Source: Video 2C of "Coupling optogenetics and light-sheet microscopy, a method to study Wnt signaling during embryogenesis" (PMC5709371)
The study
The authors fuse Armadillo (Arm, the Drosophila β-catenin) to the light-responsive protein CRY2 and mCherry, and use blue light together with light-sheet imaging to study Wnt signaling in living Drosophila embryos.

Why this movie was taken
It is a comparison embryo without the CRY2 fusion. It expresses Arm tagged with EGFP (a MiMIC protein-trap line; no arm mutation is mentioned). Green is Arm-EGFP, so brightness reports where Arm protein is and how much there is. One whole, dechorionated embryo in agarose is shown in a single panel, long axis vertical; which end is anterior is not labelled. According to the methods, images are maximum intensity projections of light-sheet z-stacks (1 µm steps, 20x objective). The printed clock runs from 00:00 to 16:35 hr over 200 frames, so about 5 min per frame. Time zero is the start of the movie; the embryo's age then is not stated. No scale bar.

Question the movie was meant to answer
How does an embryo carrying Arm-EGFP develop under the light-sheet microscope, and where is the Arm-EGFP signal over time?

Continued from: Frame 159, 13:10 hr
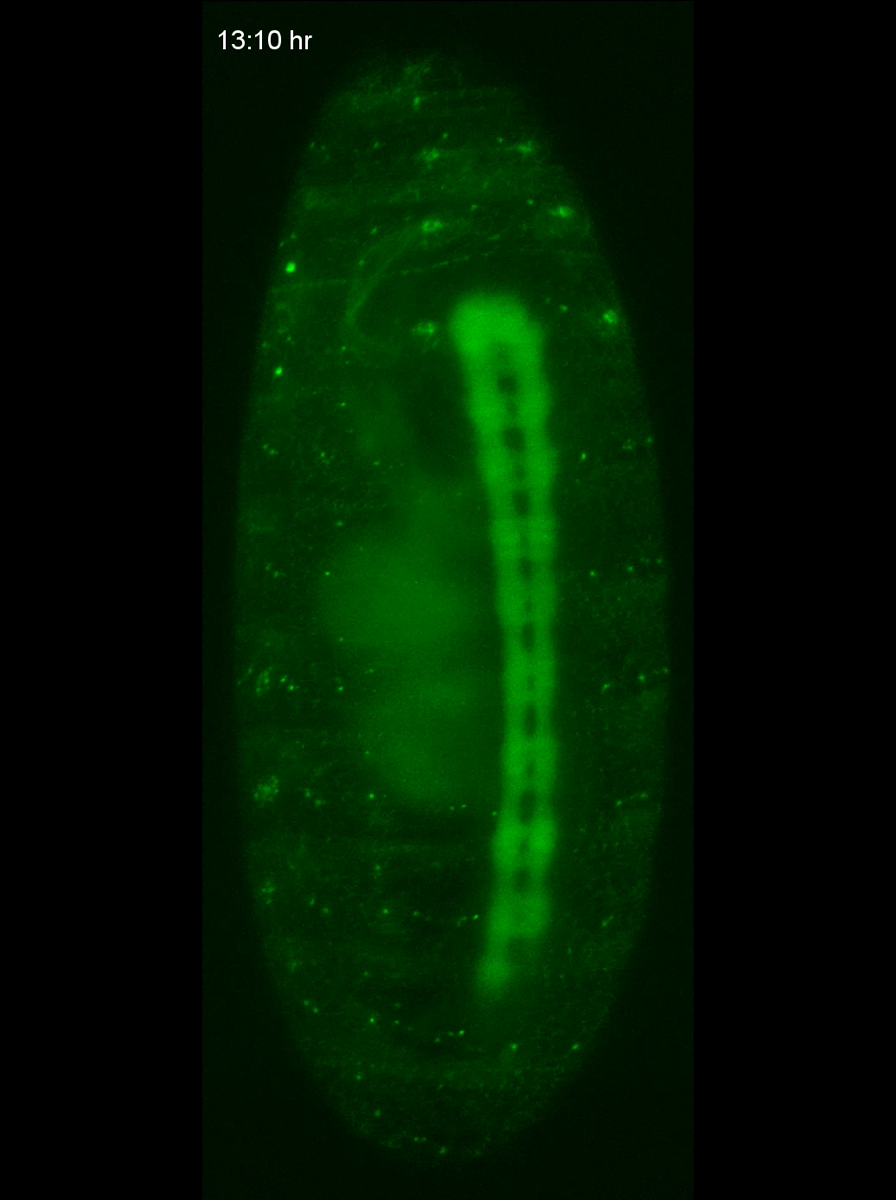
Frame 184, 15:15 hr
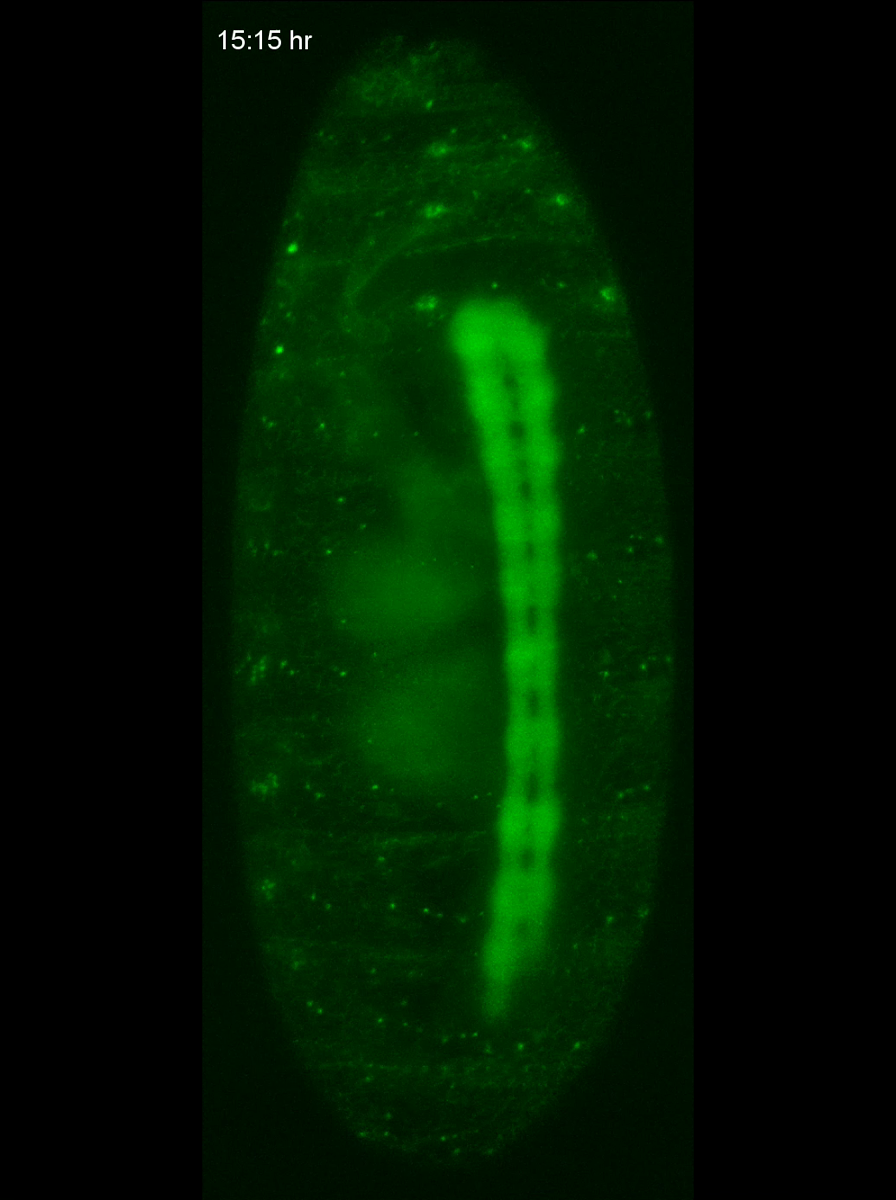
The nerve cord is still condensing, but slowly, and now more evenly along its length. The openings in the front half of the ladder move forward by graded amounts, least near the fixed front end, so the spacing between neuromeres shrinks by about 5%. The rear neuromeres also edge forward. A thin Arm-EGFP tail nevertheless reaches farther back by 14:35; it is probably terminal nerve bundles left trailing, or newly in view, rather than the cord re-extending. The openings narrow towards slits as the neuropil brightens, consistent with growing, tightly packed axon tracts.

The thoracic epidermis continues its advance: the third rosette pair moves most, the second less and the first barely, so the thorax keeps compacting against a nearly stationary head margin.

The midgut's central cleft becomes wider and darker between two smaller, dimmer chambers, probably through further constriction, gut movement or yolk use. The faint extra indentation in the rear chamber is no longer clear, so it may have been a passing view of looping rather than a lasting constriction.

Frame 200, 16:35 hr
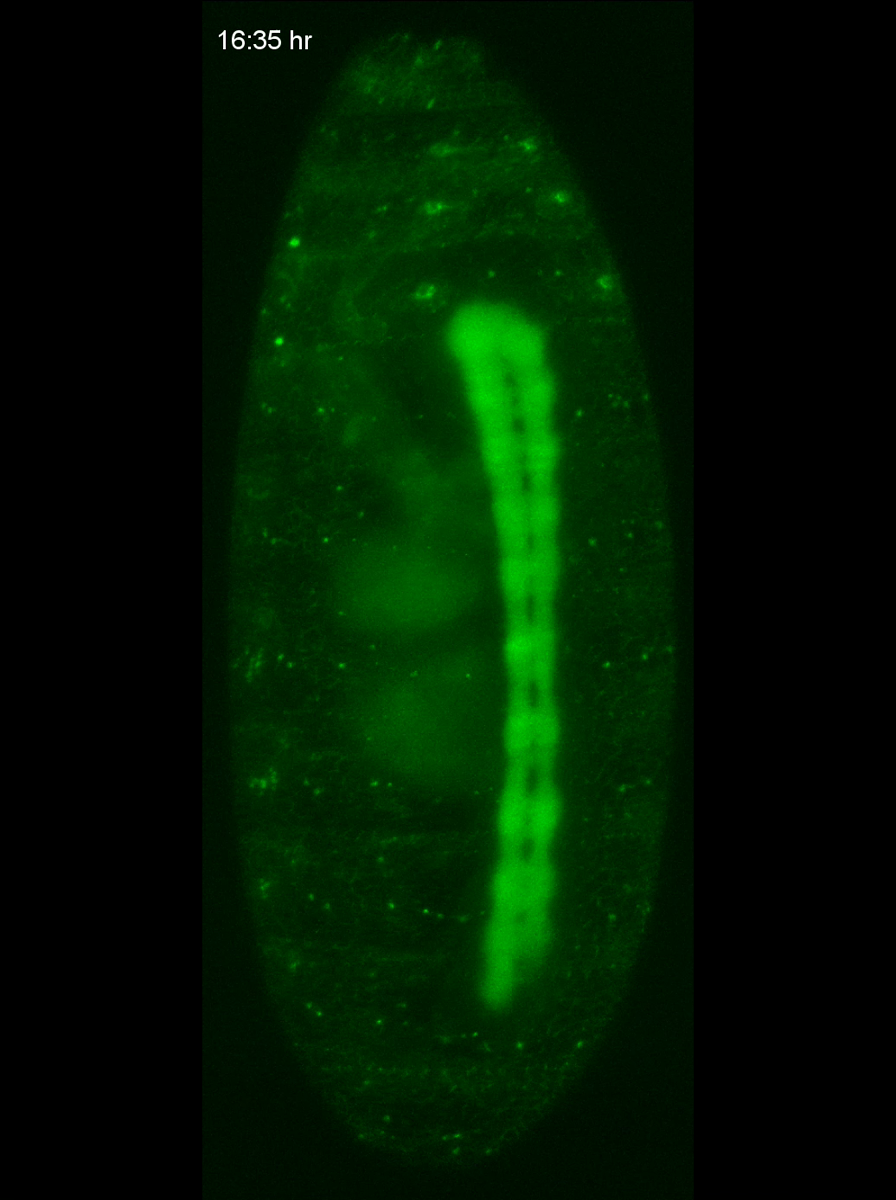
The embryo's large tissue movements are nearly finished, and only slow nerve cord condensation and slight thoracic advance remain. The cord's front stays almost fixed while its rear neuromeres and tip move forward by only about 1% of cord length. The trailing tail becomes thicker and nearly as bright as the connectives, so it is more likely the cord's own terminal tract than loose nerve bundles, as I suggested earlier. The openings stay narrow but distinct, so the neuropil is still not fully packed.

The third rosette pair edges forward while the first two barely move, so head involution has probably almost ended. The salivary gland arc holds its place and signal, and the midgut chambers dim slightly on either side of a lasting cleft. No twitching displaces the embryo between frames, so muscle contractions have probably not begun.

The cord now spans a little over 60% of the embryo, probably placing it near stage 16, in the slow second phase of condensation described in other embryos [PMC10390342]. Without CRY2, this embryo has developed from germ-band retraction to organ formation, with Arm-EGFP ending up strongest in axon tracts. Hatching and nuclear Arm are not seen.

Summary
Arm-EGFP reports adherens junctions and, later, probably axon tracts, as one protein serves several tissues in turn. At 00:00 the germ band is extended, and Arm is strongest along gnathal boundaries and the ventral midline. From the start until about 03:00 the germ band retracts: trunk grooves travel forward by up to a quarter of the embryo's length, their spacing nearly halves, and they sharpen from front to back. The probable labial lobes converge on the midline by 04:10, and from about 04:50 head tissue folds inward. From about 05:15 the thoracic epidermis and its Arm-rich rosettes are drawn forward over the nerve cord, joined from about 08:20 by the abdomen. That advance is fastest at about 09:40-10:35 and slows sharply from about 11:05.

Commissures and connectives become recognizable by 06:15-08:20, and by 09:40 a continuous ladder is exposed as the midgut is cleft into chambers. From about 08:40 the cord condenses: neuromeres draw together, fastest by 11:05, openings narrow and the neuropil brightens, slowly continuing to 16:35. The embryo thus passes from germ-band retraction to organ formation, probably reaching about stage 16. Hatching is not seen.

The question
The movie answers both parts partly. Development without CRY2 proceeds through germ-band retraction (00:00-03:00), head involution (04:50 onward), midgut division (09:40) and cord condensation (08:40-16:35), with no obvious arrest, matching the authors' description of it as normal. Survival to hatching is not shown. Arm-EGFP distribution is clear at tissue scale: folds and midline at 00:00, groove lines and lobe clusters at 04:10, then the nerve cord, which dominates from 09:40 to 16:35 above a dim, punctate epidermis. Projection, tissue overlap and probable yolk autofluorescence limit comparisons of amount. Cytoplasmic and nuclear pools are not resolved, so Wnt activity cannot be read. One embryo cannot establish normal timing or variability.

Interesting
1. The nerve cord brightens by more than half between 08:20 and 16:35 while the flank epidermis stays unchanged. Arm may accumulate with N-cadherin on growing axons, although packing and clearer optical access also contribute. I am confident of the brightening but not of its cause. Normalizing to a neuronal membrane marker, and comparing with N-cadherin mutants, would help separate these.

2. Cord condensation is uneven. Between 08:20 and 16:35 the ladder of openings shortens by about 23%, mostly from the rear, yet the terminal tip retracts by only 2-3% of the cord's length and a bright tail persists. Terminal nerves may anchor it, or the tail may grow or come into view; I am moderately unsure. Laser-cutting those nerves, with a second neuronal label, would test anchorage.

3. Development looks slow. Going from the start of retraction (stage 12, about 8 h) to a stage-16-like form (about 14 h) takes roughly 6 h in the standard timetable [PMC4978892], but over 16 h here. Cool imaging is likely, since embryogenesis takes 33 h at 17.5 °C against 16 h at 27.5 °C with all stages scaling together [PMC3998915], but it may not explain everything; light stress or the tag could contribute, or the final stage may be underestimated. Confidence is moderate because both stages are estimated. Temperature-matched siblings, unimaged or untagged, would discriminate.

